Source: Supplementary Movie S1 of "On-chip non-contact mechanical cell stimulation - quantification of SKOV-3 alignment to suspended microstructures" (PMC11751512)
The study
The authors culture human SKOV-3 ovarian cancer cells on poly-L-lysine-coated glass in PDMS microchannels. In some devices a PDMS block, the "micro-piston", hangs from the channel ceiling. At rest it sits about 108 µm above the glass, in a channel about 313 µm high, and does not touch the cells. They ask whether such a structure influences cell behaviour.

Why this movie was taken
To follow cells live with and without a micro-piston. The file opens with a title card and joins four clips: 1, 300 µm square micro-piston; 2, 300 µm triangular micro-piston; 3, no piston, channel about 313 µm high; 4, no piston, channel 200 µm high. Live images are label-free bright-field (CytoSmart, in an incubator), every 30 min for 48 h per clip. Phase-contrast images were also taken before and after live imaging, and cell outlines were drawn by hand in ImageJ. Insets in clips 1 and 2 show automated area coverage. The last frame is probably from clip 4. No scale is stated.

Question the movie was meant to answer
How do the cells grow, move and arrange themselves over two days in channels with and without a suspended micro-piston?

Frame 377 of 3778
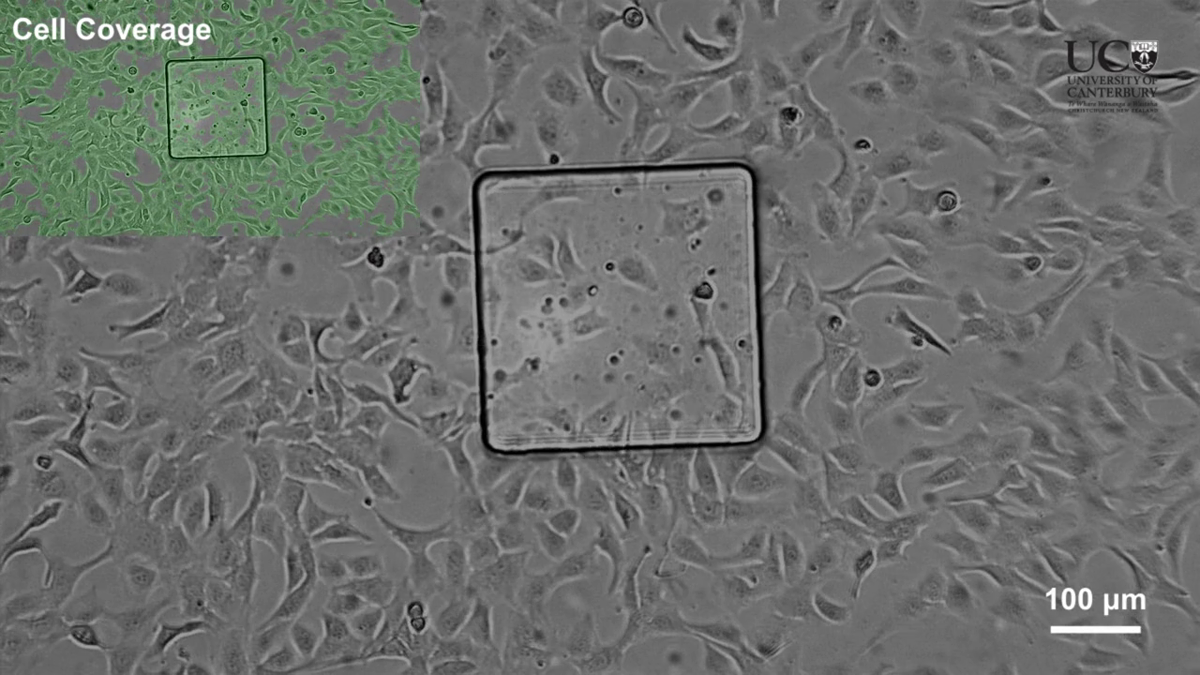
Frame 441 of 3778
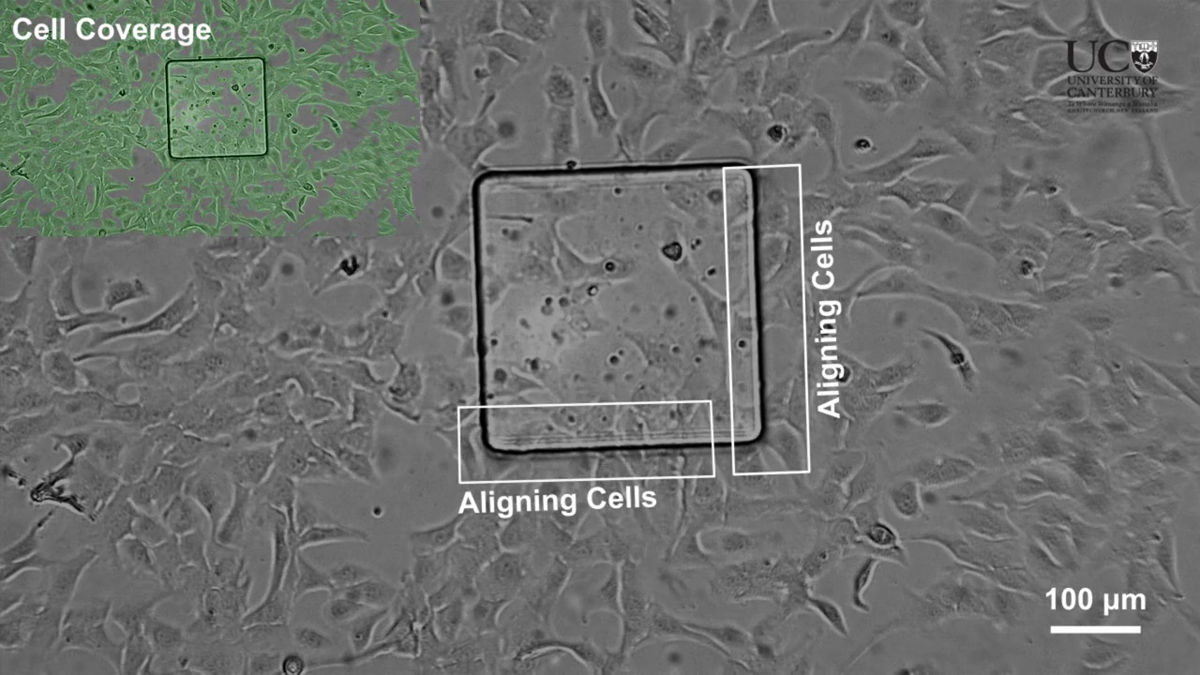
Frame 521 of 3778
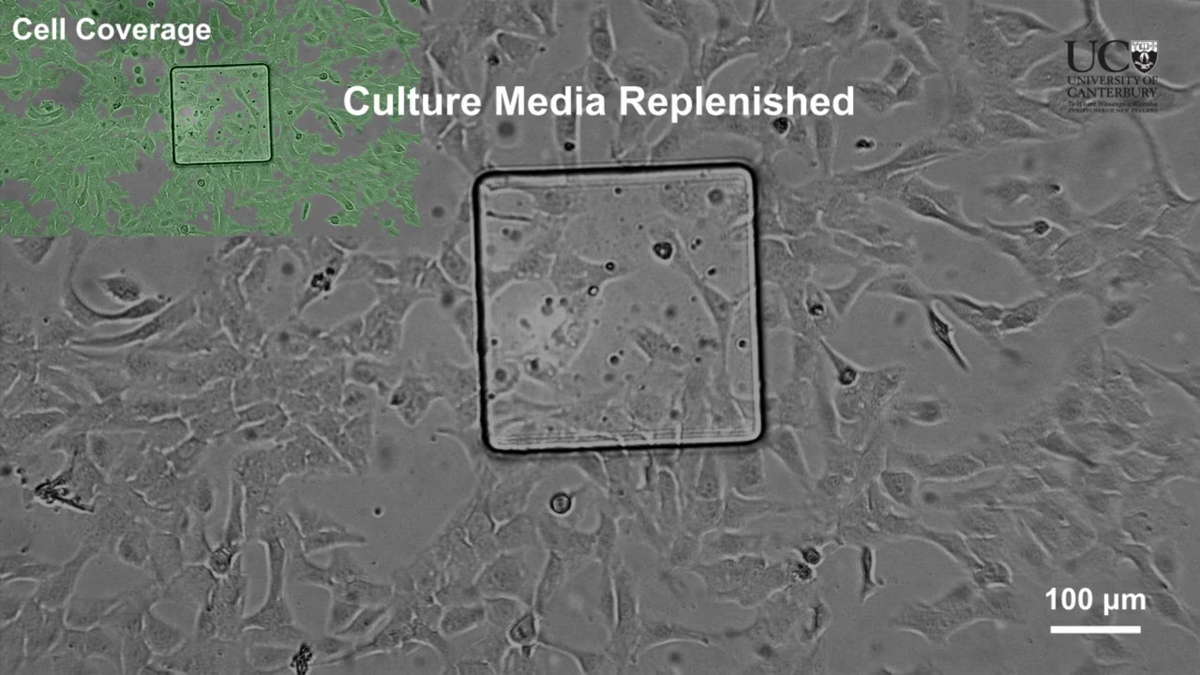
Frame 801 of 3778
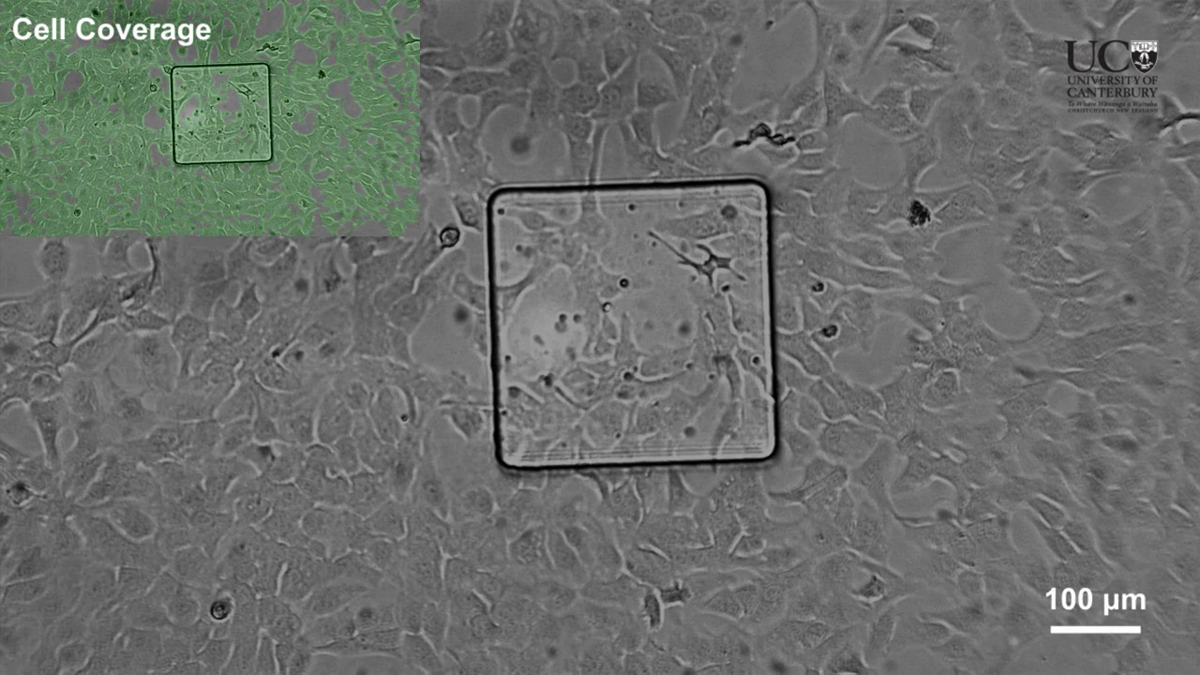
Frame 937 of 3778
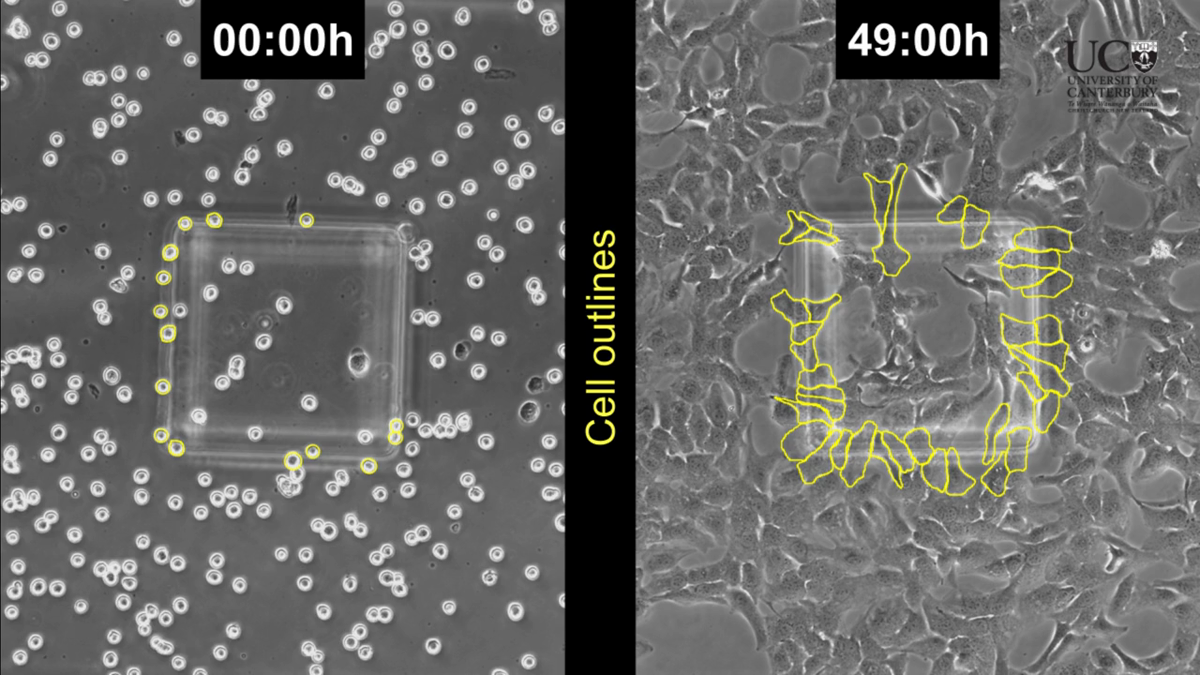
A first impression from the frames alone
Cells lose visible spread area for about 18 h, and the decline reverses right at the medium exchange. The plotted coverage falls from about 81% at 6.5 h to about 72% at 24 h, dips at the exchange, then climbs to about 85% by 35 h. Cell texture in both piston-free cultures also fades and recovers near field shifts that suggest handling. The triangular-piston culture shows neither a shift nor a rebound. A steady loss of area in a dividing population is unexpected. Inference: depletion of medium in a microchannel may reduce spreading or edge contrast, and fresh medium reverses it. Refocusing, or a mask that misses very thin cells, could also explain it. The piston is not needed for the effect.

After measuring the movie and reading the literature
Medium change restarts cells and closes gaps
Ovarian cancer cells in a narrow channel slowed down and gathered together, leaving growing bare patches, until the medium was changed at about 24 h, after which they moved more and covered the patches; the plotted loss of area before that is partly optical, and fresh medium as the cause is likely but untested.

What could not be tested comes first. Only one culture is labelled as fed, there is no sham exchange, and neither medium composition nor true cell area was measured. The cause is therefore inferred.

In the square-piston culture, plotted coverage falls from 80.7% at 6.5 h to about 73% at 18 h, stays flat to 24 h, dips as medium is replaced, and reaches about 85% by 35 h. The first reader's curve is right, except that the loss ended some hours before the exchange.

At 5 h the cells are separate, thick-edged and haloed, with many narrow spaces. By 24 h they form thin cohesive patches around a few large, smooth-edged holes. In one region gaps fall from 30 to 18 while mean size rises more than fivefold, and the halo fraction halves. Early halos make the mask count narrow spaces as cell, so the decline mixes gathering of cells with optical over-counting. It does not show that each cell shrank.

The rebound is firmer. Gaps shrink over hours. Movement, measured separately, had halved, nearly doubles, and fades again. In 3 of 3 clips disturbed at 24-26 h, the clip's largest upward step in movement lies within about 1 h of that disturbance; 15 of 18 regions speed up, 3 slow. In the undisturbed triangle clip 2 of 6 do, and after two other optical jumps 0 of 6 and 1 of 6. This argues against refocusing alone and against a need for the piston. It does not prove feeding: clips 3 and 4 are not stated to be fed, clip 3 lacks a clear earlier decline, clip 2 differs in density, and all rebounds occur at nearly the same age after seeding. Rounded cells become frequent 4-11 h later in clip 3 and by eye in clip 1, but the automatic counts fail elsewhere.

The best explanation, at about 65%, is that fresh medium restores movement and gap covering in a small closed volume; depletion, acidity and evaporation cannot be told apart. The paper gives evaporation as its reason to replenish and no passage or figure opened discusses the curve. Its sparse-culture stills keep gaps on Day 2, so closure is not universal. The nearest opened paper shows 24 h feeding cycles in stem cells; serum-driven restart of migration is known in keratinocytes. What remains new is the time course in SKOV-3 channels. It is modest, useful mainly as a warning about feeding state and automated coverage. An exchange with conditioned medium would decide it.

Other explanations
1. Mask and halo artefact. FOR: halo fraction 15.1 to 8.1% over frames 302-519. AGAINST: large gaps with clear borders grow and close by eye; gap growth in 7 of 7 window/threshold settings, weakest in the noisiest. Whole effect 10%; inflates the plotted decline about 75%.
2. Refocus or stage shift. FOR: field shift and contrast drop at the exchange; may explain the 24.5 h dip and part of the fast change in clip 4. AGAINST: ten-hour rise, transient motion, 0 of 2 other optical jumps followed by a motion step. 10% for the whole rebound.
3. Evaporation raising osmolality. FOR: named by the authors as the reason to replenish. AGAINST: unmeasured. Not separable from nutrient, serum-factor or pH loss; inside the 65%.
4. Flow or temperature shock of handling. FOR: simultaneous. AGAINST: response lasts about 12 h, the temperature dip one or two readings. About 10%.
5. Clock from seeding. FOR: all three rebounds lie at 24-26 h, and rounded cells follow at about 28-36 h. AGAINST: clip 2 lacks it (2/6 regions); steps coincide with each clip's own disturbance, but these times differ by under 2 h, so this is weak. About 15%.
6. Piston. AGAINST: both piston-free clips rebound. Under 3%.
Figures overlap because more than one may contribute.

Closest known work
PMC8915856 (opened, passages), nearest: mouse embryonic stem cells reach a low of S-G2-M cells about 24 h after feeding and re-enter the cycle after medium change, usually 6-8 h after the low. Same: a 24 h feeding state reversed by exchange. Differs: plates, stem cells, cell-cycle reporter; confluence is reported as an S-shaped rise.
PMC6131553 (opened, passages): keratinocyte sheets after 2-3 days without serum and then re-stimulation show a burst of collective migration, division at 25-30 h. Same: renewed factors restart movement. Differs: deliberate starvation, long-range coordination, later division.
PMC9371707 (not opened; abstract opening): serum-stimulated exit from quiescence in keratinocytes.
PMC4260842 (not opened; abstract opening): halo correction for confluence; supports the mask caveat.
Left as new: only the time course of gap opening, closing and motion in static SKOV-3 PDMS channels around an ordinary medium change. Not found in searches 25-27, 30-33, 37, 38 (titles and abstracts only).

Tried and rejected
First block-matching script returned nothing; redone on smaller regions and on six regions per clip. The ring counter works in clip 3 but misses rounded cells visible in clip 1 and picks up debris in clip 4; the compact-object count is also debris-contaminated and falls in clips 1 and 4. So no division claim is made beyond clip 3 and an eye count in clip 1. Two-line fit of the plot gives a break at 20 h, because it omits the plateau; the sign change is still at the exchange. Whole-field contrast rejected as a spreading measure because it falls as cells flatten. Clip 2 inset curve rejected, out of step. At the exact disturbance times, the step is not always the top of 68 candidates: 5, 2 and 0 candidates are higher in clips 1, 3 and 4; the maxima lie within about 1 h.

